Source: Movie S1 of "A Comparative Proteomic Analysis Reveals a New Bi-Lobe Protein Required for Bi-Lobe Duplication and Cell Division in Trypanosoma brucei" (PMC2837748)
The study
The authors compare the proteins of extracted flagellar complexes and purified flagella of the parasite Trypanosoma brucei, choose one leucine-rich repeat protein, TbLRRP1, and deplete it by tetracycline-inducible RNA interference in procyclic (insect-stage) cells to test what it does.

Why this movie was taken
It is the control recording of a cell motility assay; companion movies show TbLRRP1-RNAi cells at 24, 48, 72 and 96 h after induction. The caption says only "control cells"; these are presumably the same RNAi line without induction. Culture was diluted to about 100,000 cells/ml and 10 µl was loaded into a hemocytometer. Single panel, transmitted light, 20x NA 0.4 objective, no fluorescent marker. The grid lines are the hemocytometer ruling. The caption states one image per second for 1 minute, but the printed clock runs from 0 to 27.6 s in the usable frames, so the exact frame interval is unsure. Scale bar 50 µm.

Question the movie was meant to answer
How do individual control cells move in the chamber over the recording, and along what paths?

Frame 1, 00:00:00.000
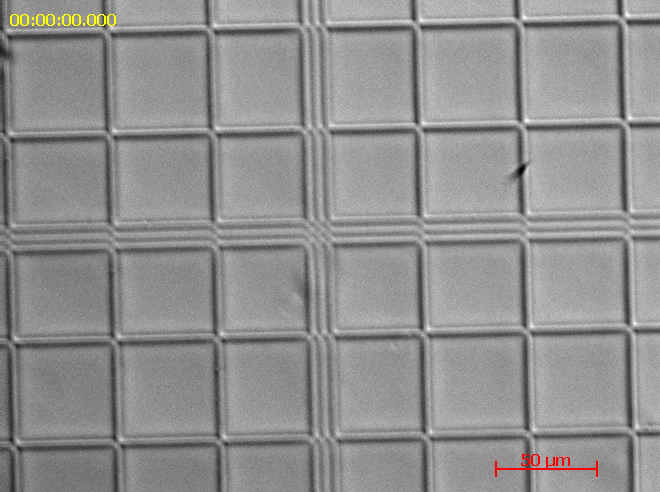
Procyclic *Trypanosoma brucei*, the tsetse-midgut form, is a slender cell driven by one flagellum. This emerges from the flagellar pocket near the posterior end and runs forward attached along the body, with its tip free at the anterior. Its 9+2 axoneme is flanked by a paraflagellar rod. From other work, dynein-driven bends normally start at the tip and travel toward the base, pulling the cell along flagellum-first while the body twists; reversed beats and tumbling reorient it. Net travel therefore needs both a working beat and a flagellum properly attached to the body. The experiment asks whether losing TbLRRP1 disturbs this, and these presumably uninduced cells set the baseline.

The cells are sparse, as expected for such a dilute culture, and free to swim without crowding. One dark, elongated body, roughly 13 µm in visible length, lies across a ruling in the upper right and is probably a trypanosome near focus. Fainter, blurred shapes beside the central triple ruling and in the square below and to its right may be cells at other depths, since the chamber is much deeper than the focal plane. At this resolution the flagellum cannot be made out, and a single frame cannot show who is swimming or which end leads; displacement against the fixed grid will decide that.

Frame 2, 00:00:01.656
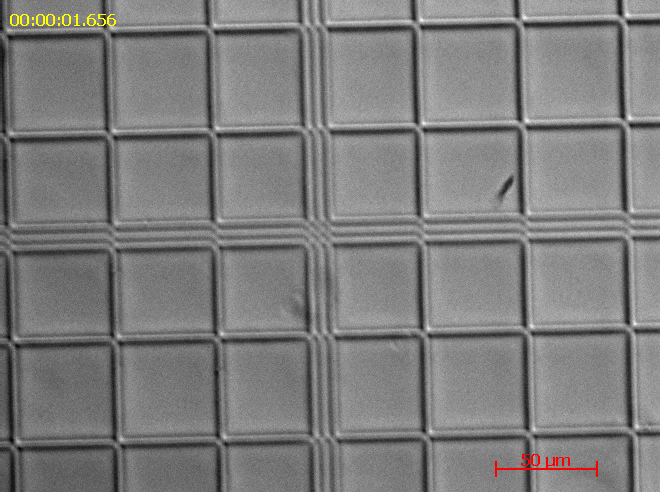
The trypanosome on the ruling is swimming: its body has left the line and moved about 10 µm into the neighbouring square, roughly along its own long axis. That is a minimum of 6 µm/s, since any detour between frames is missed. In other work, uninduced procyclic cells averaged about 4.6 µm/s net although their actual path was several times faster [PMC9536576], so this is a normal pace. The thinner, fainter end leads and the broader, darker end trails, as expected if the flagellar tip at the tapered anterior pulls the cell forward by tip-to-base beating, although the flagellum itself is not resolved.

The body has also turned by roughly 15 degrees, so the path is probably gently curved; yaw from the asymmetric, twisting beat could do this. The blur beside the central triple ruling is moving too: its two dark lobes, probably the out-of-focus image of a single cell, shift together by roughly 12 µm, so a second trypanosome may be swimming at another depth. Both move in roughly the same direction, so this interval alone does not exclude flow. The pale shape in the square below and to its right stays put and may be debris or stuck to the glass.

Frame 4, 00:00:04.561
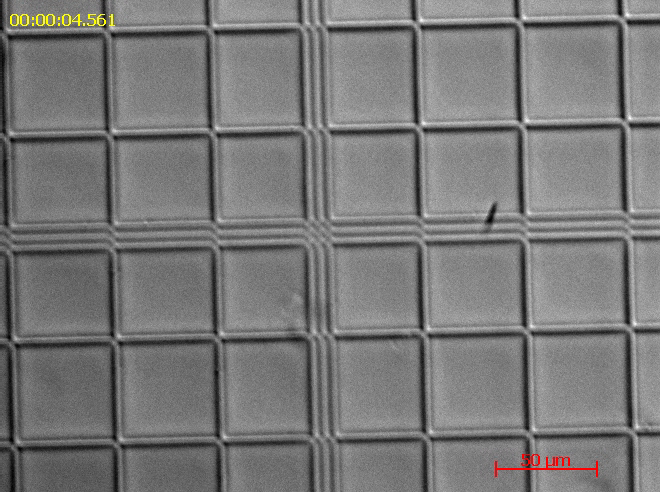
The trypanosome keeps swimming in the same direction, without stopping or reversing, so its flagellum is probably sustaining the forward beat. Its body has advanced about 15 µm in 2.9 s, roughly one visible body length, and its front end now lies over the horizontal triple ruling. The speed is a fairly steady 5 µm/s, somewhat below the first estimate.

The same faint, thin end leads, and the body has turned by about 10 degrees as the path bends with it, consistent with active steering or a beat that is slightly asymmetric. The dark part now looks widest near its middle and tapers at the rear, so taper is weaker evidence for polarity than I suggested; body rotation or tilt through focus could explain the change.

The blurred second cell by the vertical triple ruling also keeps travelling, roughly 13 µm or 4 to 5 µm/s. Its two dark lobes draw closer together and darken, as expected if it is swimming toward the focal plane. The pale shapes nearby stay put.

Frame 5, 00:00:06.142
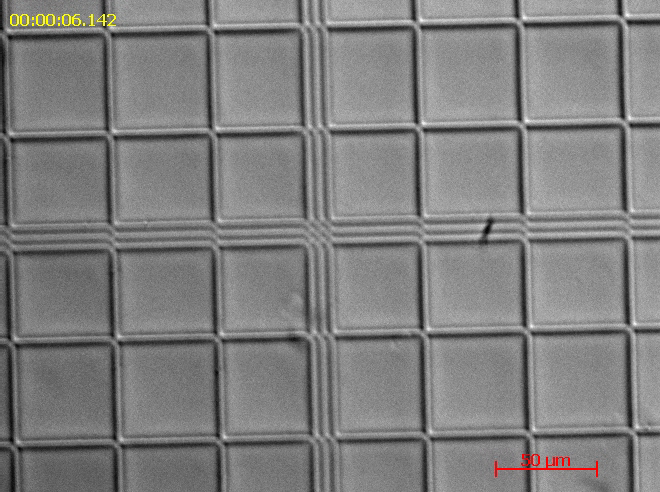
The trypanosome keeps cruising forward with the same end in front. Its body advances about 7 µm in 1.6 s, close to 5 µm/s, and now spans the horizontal triple ruling. That matches the previous interval, so the flagellum is probably still sustaining net forward thrust, with no stop or reversal lasting long enough to show. The heading has barely changed, so the earlier curve has nearly straightened; this fits a transient steering adjustment better than a constant turning bias.

The body now looks slightly kinked, with a darker front part. A flagellar bend deforming the attached body, or the body rolling as it swims, could do this, but the rulings beneath distort its outline and individual beats are far too fast to follow here.

Beside the vertical triple ruling, the blurred second cell slows: its paired lobes shift only about 3 µm together in the same direction as before. A pause, a turn, or swimming more steeply through the depth of the chamber could each explain this, and the cell is still too far out of focus to tell them apart.

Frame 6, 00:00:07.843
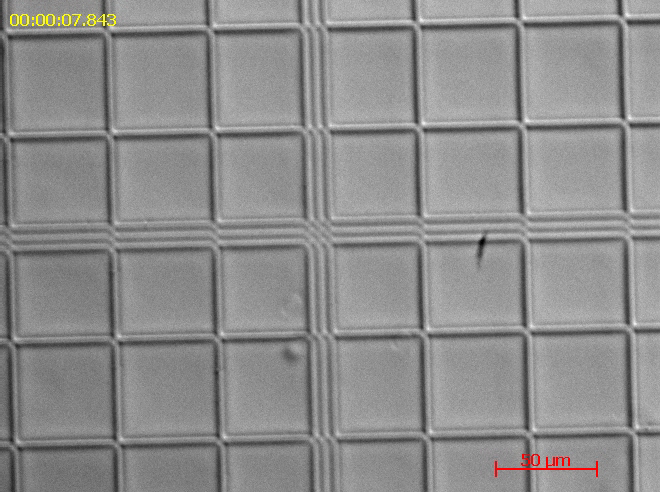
The trypanosome keeps swimming with the same end leading, moving about 9 µm in 1.7 s, or 5 to 6 µm/s. It has almost cleared the horizontal triple ruling, so the flagellum is probably still generating steady forward thrust. The body has swung by roughly 9 degrees, but its path has not bent to match, so this is probably wobble from the twisting beat rather than steering.

Off most of the ruling, the body again shows a thin, faint leading end and a broader, darker rear. This restores some support for a flagellum-first cell, though tilt through focus could still mimic the taper.

Beside the vertical triple ruling, the second cell has picked up speed again: its dark lobes shift together by about 9 µm, near 5 µm/s, passing the pale shape, which stays where it was. The lobes are darker and closer together, so the cell is probably still swimming toward focus; passive drift at its depth is not excluded.

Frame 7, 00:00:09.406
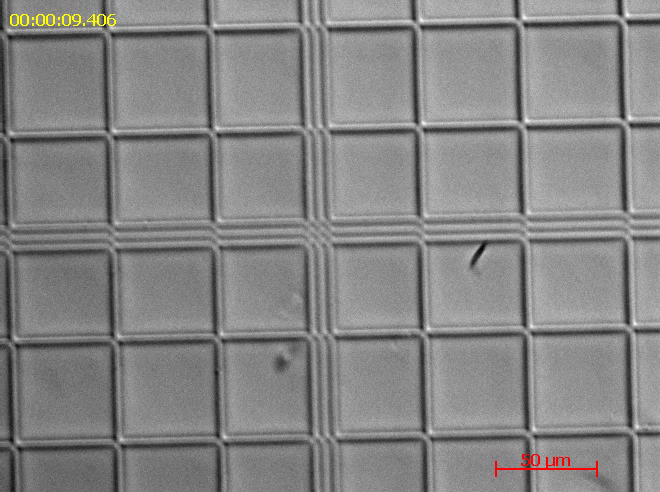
The trypanosome has slowed and is reorienting: its body centre advances only about 4 µm in 1.6 s, near 2.5 µm/s and about half its earlier pace, while its long axis turns by roughly 20 degrees. The rear has moved forward, but the front has mostly swung sideways, and a faint extension at the front appears hooked back. This is probably the anterior end with its flagellum bending, so that the beat briefly turns the cell more than it propels it. A short reversed beat, or swimming partly out of the focal plane, could also lower the apparent speed.

Beside the vertical triple ruling, the second cell has moved another 7 µm or so, between 4 and 5 µm/s. Its two blurred lobes have almost closed up as it nears focus, while the pale shape nearby stays put. With this cell at full pace as the first one slows, a shared drift explains little. A blurred streak at the lower right edge, faintly present since the start of the recording and now darker, may be a third cell well out of focus.

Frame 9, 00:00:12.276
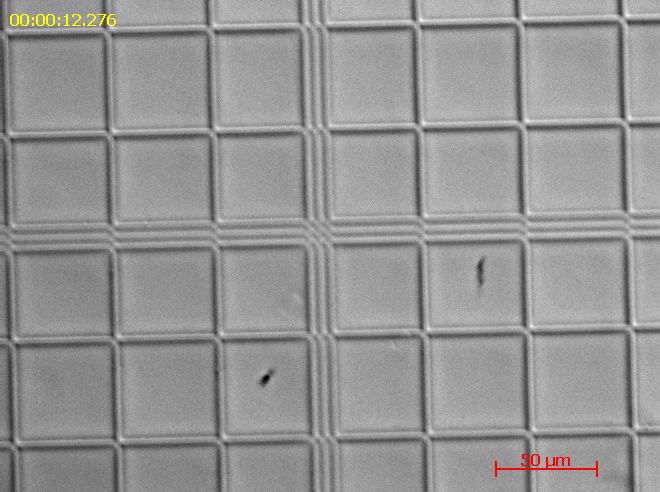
The trypanosome almost stops, completes its turn and picks up forward travel again. Over the first 1.3 s the body barely advances, about 1 µm, while the thin front end bends sharply to one side. The body then swings into line behind it and moves 7 to 8 µm in 1.6 s, near 5 µm/s, on a heading 25 to 30 degrees from the old one. Because the front bends before the body turns, the flagellated anterior is probably steering, with the stiffer body following. This weakens a sustained reversed beat as the cause of the slowdown, though the frames are too sparse to exclude brief reversals.

Left of the vertical triple ruling, the two blurred lobes merge into a single compact, elongated cell that has moved about 15 µm in 2.9 s, near 5 µm/s. This makes it convincingly a second swimmer that has come into focus by changing depth as it travelled. Its short outline, about 10 µm, may mean it is tilted. The pale shapes nearby remain put.

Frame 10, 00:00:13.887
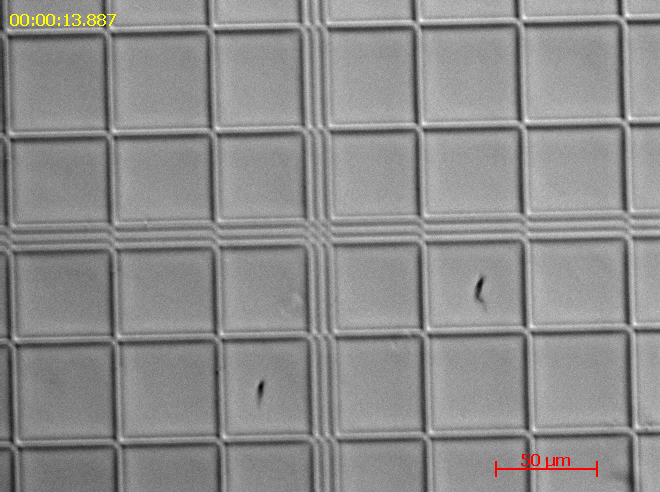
Both trypanosomes keep swimming with the same end leading, so their flagella are probably still pulling them along. The first cell is back at cruising pace, about 8 µm in 1.6 s or 5 µm/s, so the slowdown was only a brief reorientation. Its thin front now angles sharply away from the body axis, to the opposite side from the body's tilt. This could be a flagellar bend passing along the flexible anterior or the start of another turn; a single frame cannot separate them.

The second cell, left of the vertical triple ruling, is turning: it covers about 6 µm at 3.5 to 4 µm/s while its body swings by roughly 30 degrees and its path bends by about 20 degrees the same way, off the steady oblique course it had held. It now shows a faint, tapered leading end and a darker rear, as expected for flagellum-first swimming, and its longer outline suggests it is lying flatter.

The turn brings the two bodies nearly parallel, although their paths in this interval still differ by roughly 20 degrees. Each body realigning with its own path favours self-propulsion over a shared current.

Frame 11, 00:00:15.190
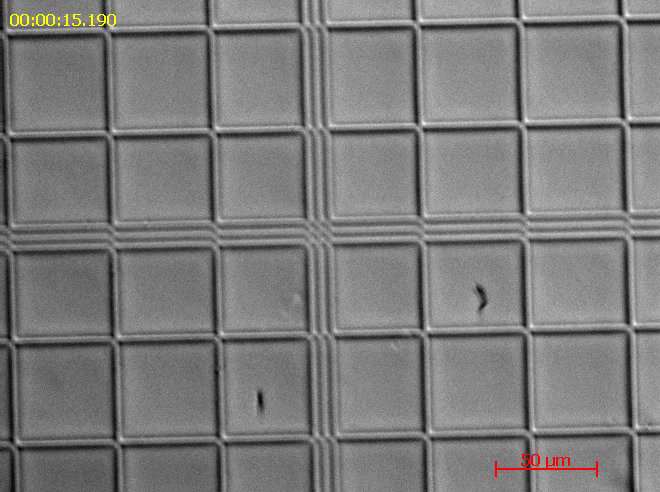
The first trypanosome flexes strongly while still moving forward. Its dark body is bent near the middle by roughly 50 degrees, and the bend now bulges to the opposite side from the last frame. The rear half has swung toward the direction the thin front pointed before, while the front now angles back the other way. This fits the flagellated anterior steering first and the body following, but a roll of a curved cell would also flip the bend. Flagellar bends are probably deforming the attached body itself, so my picture of a stiff body trailing a flexible front was too simple. The body centre advances about 5 µm in 1.3 s, near 3.5 µm/s, with the front shifting mostly sideways, so some beating probably goes into reorientation.

The second cell advances about 5 µm at a steady 4 µm/s, faint end first, and yaws by some 20 degrees. The headings remain nearly parallel, but drift alone would not explain the active-looking bending.

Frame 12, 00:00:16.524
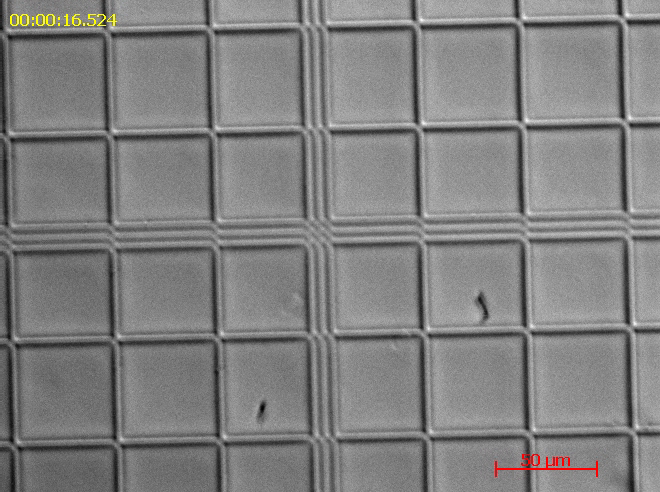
Both trypanosomes keep moving forward and flexing. Each advances about 4.5 µm in 1.3 s, near 3.5 µm/s, in almost the same direction, which by itself would fit a slow shared current. The pale shapes that have not moved may be stuck to glass, but a faint, loose-looking speck elsewhere in the chamber, which jitters from frame to frame, has shifted only 1 to 2 µm. Drift therefore probably supplies little of this travel, unless flow differs with depth.

The first cell's body has changed shape: the rear and middle are nearly straight, and the sharp bend now sits close to the front, which still hooks the same way. Shape changes like this are hard to explain by drift and fit a working flagellum deforming the attached body. The bend's apparent forward shift says nothing about wave direction, because many beats probably pass between frames.

The second cell yaws by roughly 15 degrees, faint end still first, and now points obliquely to its path. That weakens my argument that each body realigns with its own path; beat-driven wobble or rolling could produce the mismatch.

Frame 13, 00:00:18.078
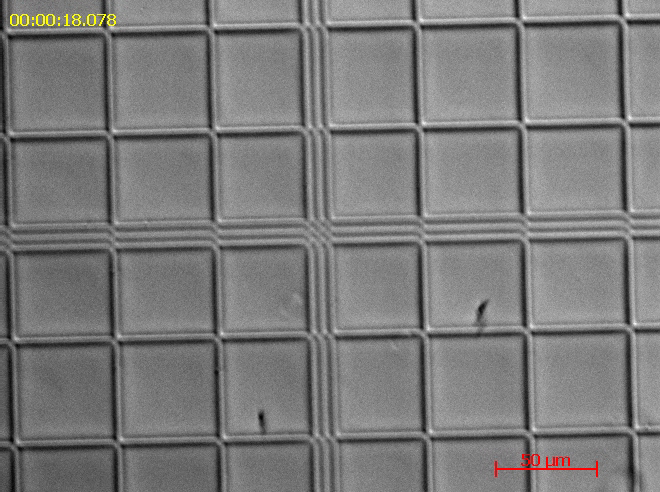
Both trypanosomes keep moving forward while their bodies swing from side to side, as expected when a beating flagellum bends and probably rolls the body it is attached to. The first cell's dark rear half turns by roughly 40 degrees, toward the side where its front hooked in the last frame. This again fits a front that steers and a body that follows, although a roll could flip the bend. Its faint front now reaches the next ruling, probably dipping out of focus. The body advances only about 3 to 4 µm in 1.6 s, near 2 to 2.5 µm/s.

The second cell covers about 5 µm at 3.5 µm/s, faint end first, and its body swings back by about 25 degrees across an almost straight path. The mismatch I noted last time is therefore better read as wobble than as a turn. The shared heading still allows some current, but a uniform flow would not produce this flexing.

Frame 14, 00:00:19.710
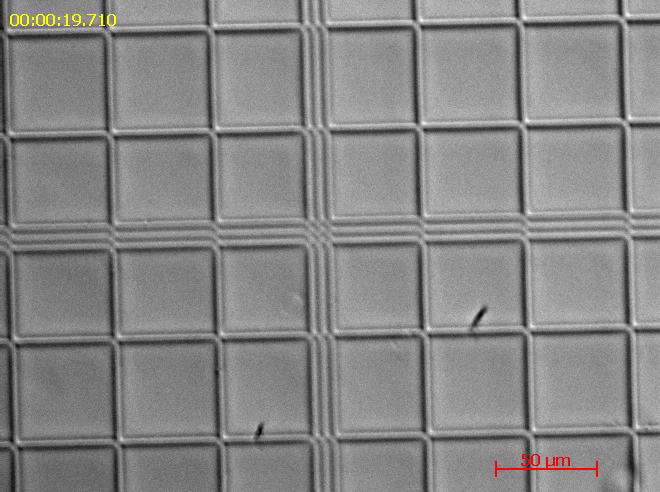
The first trypanosome has straightened along most of its length: the dark body is nearly straight and about 13 µm long, and only the faint front tip still hooks back to one side. The middle has swung into line with the rear half, rather than the rear following the front, so my rule that the front steers and the rest follows does not hold in every interval. Repeated bending and recoil, or rolling of a curved cell, fits as well; either would be driven by the attached, beating flagellum. The body advances only 2 to 3 µm in 1.6 s, near 1.5 µm/s, a second slow interval, while the front shifts mostly sideways.

The second cell covers about 5 µm at 3 µm/s, and its body swings back by roughly 30 degrees while the path barely turns, continuing the wobble. The two cells now differ in speed on similar headings, so a uniform current could not account for all of the faster cell's travel, although flow could vary with depth.

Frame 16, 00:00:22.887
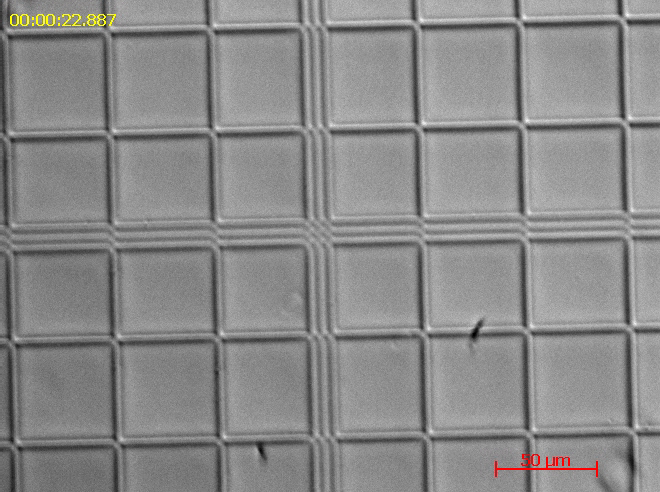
Both trypanosomes are still making forward progress while their bodies flex and turn, so this looks like active but uneven swimming. In the first cell, the straightening I noted was brief. At 21.3 s its rear half appears as two side-by-side dark strokes that meet toward the front, while its centre advances about 3 µm in 1.6 s. The rear was probably swinging or rolling faster than the camera could freeze; pitching out of the focal plane is an alternative, because cells out of focus also look doubled here. It is a single body again at 22.9 s, about 4 µm further on and crossing the ruling, with a faint front still leading. A brief beat reversal remains possible, but the cell does not back up.

The second cell crosses its ruling too, advancing about 4.5 µm and then 6 µm, so it slows and recovers. Its body rotates roughly 40 degrees in one direction, and its path begins to bend that way, which could be the start of a real turn or a wider wobble. Near the lower right edge, the possible third cell now shows as a pair of dark lobes around a bright centre, the same doubling, and is probably another out-of-focus swimmer. Because each cell changes pace and shape in its own way, steady uniform flow explains little of this behaviour.

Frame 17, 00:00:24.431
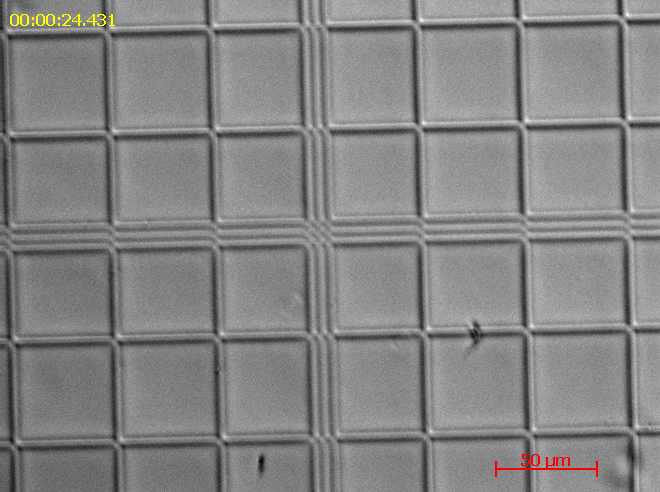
The first trypanosome has almost stopped making headway and is probably thrashing on the spot, while the second keeps cruising. The first cell's centre shifts only 1 to 2 µm in 1.5 s, near 1 µm/s, yet its body appears as several overlapping dark strokes, more than the two seen at 21.3 s. The second cell and the grid stay sharp, so the first cell was probably swinging or rolling faster than the camera could freeze, although part of its body tilting out of focus could also double the image. If it is thrashing, its flagellum is still beating, but into rotation or body bending rather than net thrust. This resembles the pause and tumble known to reorient procyclic cells after a switch to reversed beating [PMC9536576]. Snagging on the glass is possible too, and this image cannot separate them. A faint thin end still extends ahead, now angled to one side.

The second cell advances about 6 µm, near 4 µm/s, and its body swings back by 20 to 25 degrees, so last time's rotation looks more like wide wobble than a real turn. With one cell stalled and the other at full pace, a uniform current cannot explain the second cell's travel.

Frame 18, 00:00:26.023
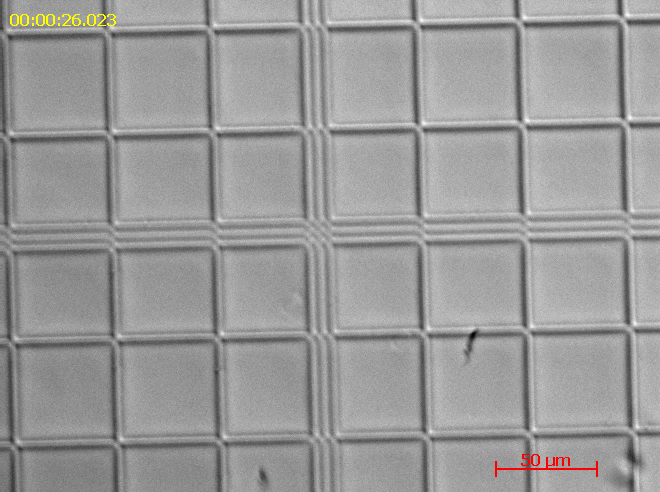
The first trypanosome has recovered from its stall and is moving forward again, so its flagellum is probably converting beating back into net thrust. Its body is a single, gently curved shape instead of overlapping strokes. The centre has moved about 4.5 µm in 1.6 s, near 3 µm/s, with the thin, faint end still leading. A small part of that shift may come from the body uncoiling, because the front tip gained slightly less, about 4 µm. The quick recovery argues against firm snagging on the glass and shows that the stall did not disable the cell. The heading is close to the earlier one, so if this was a tumble, it reoriented the cell very little.

The second cell keeps its pace, about 6 to 7 µm or 4 µm/s, while its body swings by roughly 20 degrees. That continues the wobble around a nearly straight path. Its outline is paler and softer, so it is probably leaving the focal plane as it swims.

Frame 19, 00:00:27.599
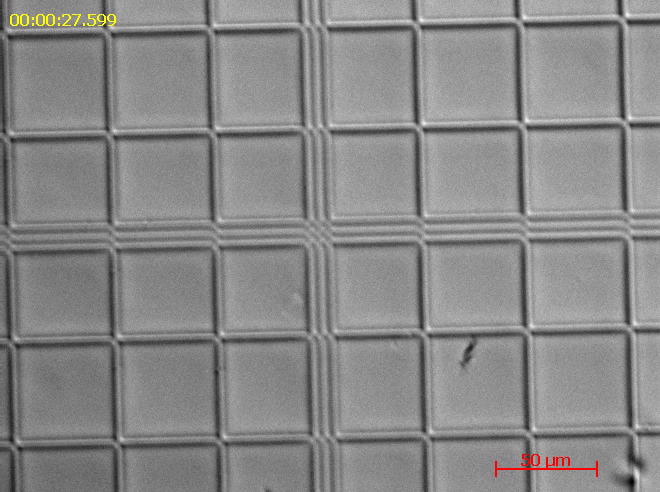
The first trypanosome keeps moving forward after its stall. Its centre advances about 5 µm in 1.6 s, near 3 µm/s, with the same end leading, so its flagellum is probably sustaining net thrust again. The body has cleared the ruling and looks like slightly offset dark strokes in line, which could be a bent, rolling body or motion during the exposure. Its heading barely changes.

The second cell is leaving the field. Only its rear remains at the lower edge, at least 7 µm further on, so it was still cruising at 4 µm/s or more. Near the lower right edge, the third cell's two dark lobes have drawn closer around a bright centre, as the second cell's did on its way into focus. Since 22.9 s the pair has crept roughly 7 µm toward the right edge, nearly at right angles to the other two cells.

Summing the steps, the first cell covered very roughly 95 µm in 27.6 s, averaging about 3.4 µm/s: mostly persistent forward runs, broken by slowing and by two brief near-stalls, one with a turn and one without. Two tracked cells make a thin baseline. A current contributes little at most, because the loose speck has wandered only about 5 µm while the swimmers covered 90 µm or more.

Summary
A procyclic trypanosome swims by beating one flagellum attached along its body; from other work, tip-to-base bends pull it flagellum-first while the body twists [PMC9536576, PMC4640498]. Here the first cell cruised at about 5 to 6 µm/s until 7.8 s, its thin, faint end leading. It slowed at 9.4 s, almost stopped at 10.7 s and left on a heading 25 to 30 degrees away, at 5 µm/s. It flexed strongly around 15 to 18 s, straightened at 19.7 s, and at 21.3 s its rear looked doubled. At 24.4 s it almost stopped again, probably thrashing, then resumed at about 3 µm/s along nearly the same heading. A second cell was travelling from the start, at first as a pair of blurred lobes out of focus; it came into focus by 12.3 s, turned onto a straight course by 15.2 s and cruised at 3 to 4 µm/s, its body swinging, until it was leaving the field at 27.6 s. A third, out-of-focus cell crept toward a different edge. Flagellar beating probably drove all this, but neither the flagellum nor individual beats were resolved.

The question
Largely answered for two cells. Both move persistently forward, without visible backing up. By 27.6 s the first has covered roughly 95 µm and lies about 90 µm from its start, so its coarse path is almost straight (0, 7.8, 15.2, 19.7 and 27.6 s). Its pace is uneven, with near-stalls at 10.7 and 24.4 s. The second covers about 100 µm net in 26 s, along an oblique course that bends by about 45 degrees between 12.3 and 15.2 s and then stays nearly straight. After 27.6 s the first cell continues on much the same course at about 3 µm/s and leaves the field near 50 s. A current is an unlikely explanation: a loose, jittering speck wanders only about 5 µm by 27.6 s, the cells change speed independently, and the third moves nearly at right angles. Two cells cannot represent the population, and frames 1.5 s apart hide short detours and reversals, so true path speeds are probably higher. The uninduced status of the cells is presumed.

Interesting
First, the first cell lost speed as its body shape became more variable: from about 5.3 µm/s before 7.8 s to about 2.4 µm/s between 19.7 and 27.6 s. Beating may be shifting from thrust to bending or rotation, or the cell may be swimming out of plane or near glass. The slowing is fairly sure, the cause is not. High-speed imaging of beat direction and three-dimensional tracking would test it.

Second, its two near-stalls had different outcomes: the one at 10.7 s came with a clear turn, the one at 24.4 s barely changed the heading. They may be complete and incomplete tumbles, brief beat reversals or transient surface contact. The doubled outlines at 21.3 and 24.4 s suggest rapid swinging, but tilt out of focus also doubles cells here. Confidence is low from two events; many high-speed tracks would give turning angles and stall durations.

Third, the second cell's body swung by 15 to 40 degrees while its path stayed nearly straight after 15.2 s. This could be the projection of a rotating, helical cell, undersampled here. Confidence is moderate for the wobble, low for the helix. Fast imaging with a flagellar label would test it.

